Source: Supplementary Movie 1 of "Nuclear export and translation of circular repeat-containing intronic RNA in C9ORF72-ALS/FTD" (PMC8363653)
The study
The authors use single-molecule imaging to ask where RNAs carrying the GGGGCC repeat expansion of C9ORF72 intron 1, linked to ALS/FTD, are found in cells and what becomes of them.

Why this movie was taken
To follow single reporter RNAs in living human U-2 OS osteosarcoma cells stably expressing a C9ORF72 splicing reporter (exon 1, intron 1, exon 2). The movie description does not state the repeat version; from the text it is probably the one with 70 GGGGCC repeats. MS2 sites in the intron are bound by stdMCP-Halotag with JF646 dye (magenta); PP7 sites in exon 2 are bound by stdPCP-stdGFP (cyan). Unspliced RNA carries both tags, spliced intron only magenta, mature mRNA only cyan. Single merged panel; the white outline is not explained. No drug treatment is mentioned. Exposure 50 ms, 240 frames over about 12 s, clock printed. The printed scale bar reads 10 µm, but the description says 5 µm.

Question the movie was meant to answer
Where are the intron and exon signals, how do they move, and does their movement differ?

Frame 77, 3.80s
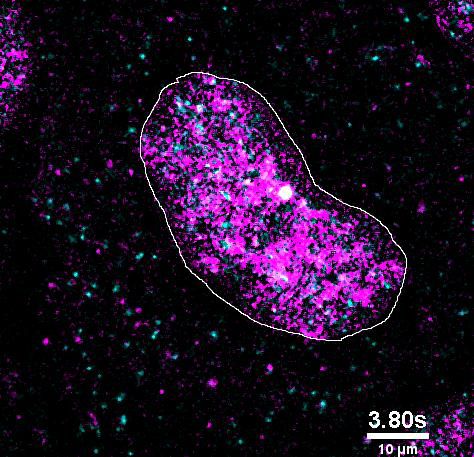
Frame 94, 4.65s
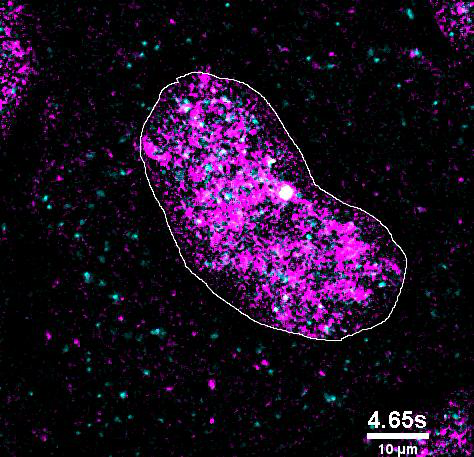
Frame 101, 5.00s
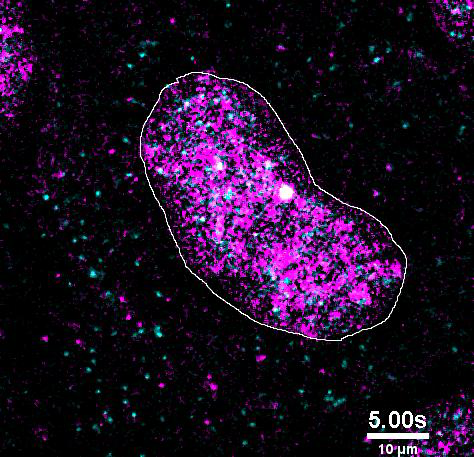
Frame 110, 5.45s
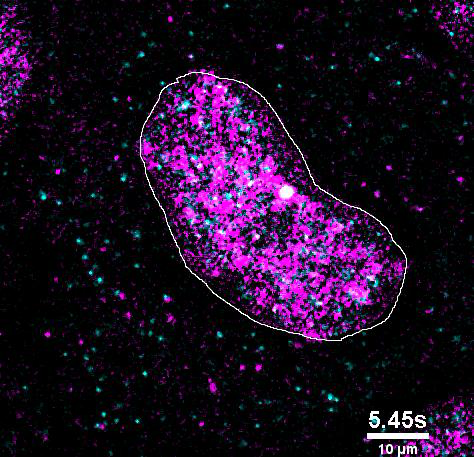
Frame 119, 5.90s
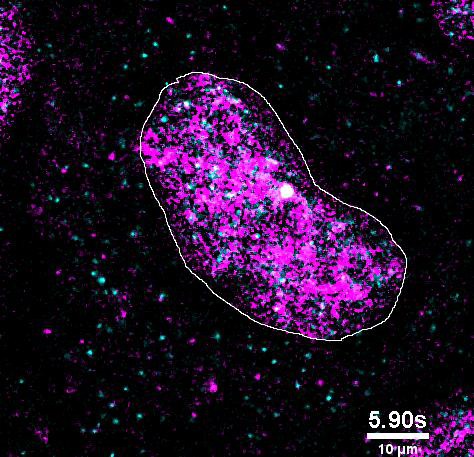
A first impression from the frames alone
One unspliced RNA (or a few) occupies a fixed site near the presumed gene for seconds. Seen: a compact spot with both MCP and PCP becomes visible at about 3.6 s. It flickers, has a gap at about 5.5-6.3 s, reappears near the same site and stays there to the end, while the surrounding pattern reshuffles. Known: freely diffusing nuclear RNA would normally leave such a site well within a second. Inference: repeat-intron pre-mRNA may be retained at a speckle or another nuclear body, or this may be a second, weakly active reporter copy. Retained pre-mRNA would be a nuclear holding step before the intron is released.

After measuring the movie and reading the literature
Unspliced repeat RNAs linger in the nucleus
In the one cell filmed, a spot near the presumed gene carrying both intron and exon labels persists for seconds, but it drifts and at one stage is two separate slow RNAs, and both dual-labelled and exon-only RNAs linger elsewhere in the same nucleus.

The first reader saw one dual-coloured spot holding a fixed place near the presumed gene. What cannot be tested here comes first: there is one cell, no speckle or DNA marker, no no-repeat movie, and the colours are clipped for display. Why anything lingers is therefore open.

The spot is real, but "one", "fixed" and "special" do not hold. The exon label is compact and above nuclear background for most of frames 128-230, after earlier visits at frames 67-110. Intron label is enriched on all 3 of the 5 track pieces long enough to score. Averaged on the moving spot it stands 112 grey levels above its surroundings, against slightly negative values at seven offsets, and 42 equally bright nuclear exon tracks without it exclude colour leakage. Against this, some magenta stays put when time is shifted, and the magenta peak follows the spot clearly in y but only marginally in x. Part of the magenta is thus static structure.

The path covers 0.6-1.1 µm after drift correction. In 15 frames between 170 and 189 two separate dual spots coexist and then approach. A second gene copy is unlikely, and brightness is like other nuclear spots. The best account is at least two slow RNAs with both tags sharing a micrometre of nucleus.

They are not exceptional. Seventeen of 70 nuclear exon tracks are dual, 3-10 µm from the large spot and no nearer to it than exon-only ones. Two spots stay for all 12 s, one dual and one without an intron peak. Long residence alone does not show retention of unspliced RNA. Dual tracks have half the diffusion coefficient of exon-only ones (0.021 vs 0.044 µm²/s), but the difference is not significant for longer tracks or with coarse grouping by site. It is a lead, not a result.

The source paper shows dual nuclear dots and granules in fixed cells (Fig. 1, Supplementary Fig. 4) and uses this movie only for cytoplasmic diffusion. The other two movies cannot test the point. Coulon and colleagues filmed unspliced reporter RNAs diffusing near their gene; Coté and colleagues argued for a slow zone around genes. What is left as new is a repeat reporter with slow dual RNAs away from the large spot, in one cell. Two tags cannot exclude an excised intron still attached to its mRNA.

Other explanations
(1) Retention at a speckle or other body: ~20%, as a cause compatible with the best explanation. For: dual tracks slower; some static magenta remains at the site after time shifts. Against: no marker, and PCP-only RNAs are also stationary.
(2) mRNA still bound to its excised intron, or a small exon-intron cluster: ~15%. Not separable with two tags; the paper calls foci at six or more RNAs, and this spot is dimmer than that by my rough count.
(3) mRNA-only spot sitting on or beside static magenta: ~8%. For: time-shift residual, weak x correlation, last bin. Against: offsets, y correlation, PCP-only controls.
(4) Second weak transcription site: ~5%. Against: two spots that separate and meet, wandering of 0.6-1.1 µm, ordinary brightness.
(5) Focus or drift artefact: ~2%. Shared drift corrected; focus could explain the gap only.

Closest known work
Nearest: PMC4210818 (opened; Coulon 2014), live dual-colour intron/exon imaging of a beta-globin reporter; mobile unspliced RNAs enriched within ~2.4 µm of the gene, about 13 s to splicing, D 0.12 µm²/s by RICS; dispersed through the nucleus under spliceostatin; warns that dual spots may be intron still bound to mRNA. Same: single dual RNAs near the gene. Left as new: a C9ORF72 repeat reporter, and dual tracks 3-10 µm from the large spot without drug, in one cell. The lower D here is from selected long tracks and is not comparable to RICS.
PMC10997330 (opened; Coté 2024): pre-mRNA moves slowly in a zone around the gene; single live RNAs not detectable.
PMC9221825 (opened): tracked MEG3 RNA confined at speckles under DRB.
PMC13561874 (opened): retained-intron RNAs with GC-rich introns at the speckle periphery; no live tracking in the passages read.
PMC6901260 (abstract only): mRNA held at the gene until processing.
PMC4766718 (abstract only): intron retention in C9orf72 mRNA.

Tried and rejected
MCP as mere background: largely rejected by offsets and PCP-only controls, but a static part remains. Repeated or spliced frames: none. Dual tracks nearer the large spot than PCP-only: no (median 6.7 µm both, P=0.58), which goes against a gene-proximal slow zone here. A single molecule throughout: rejected for f170-189. First centroid for the large spot failed (wrong window) and was redone. The cytoplasm list of a check included nuclear tracks; a stricter mask was used in a check. Searches for pre-mRNA slower than mRNA found no direct measurement in titles and abstracts.

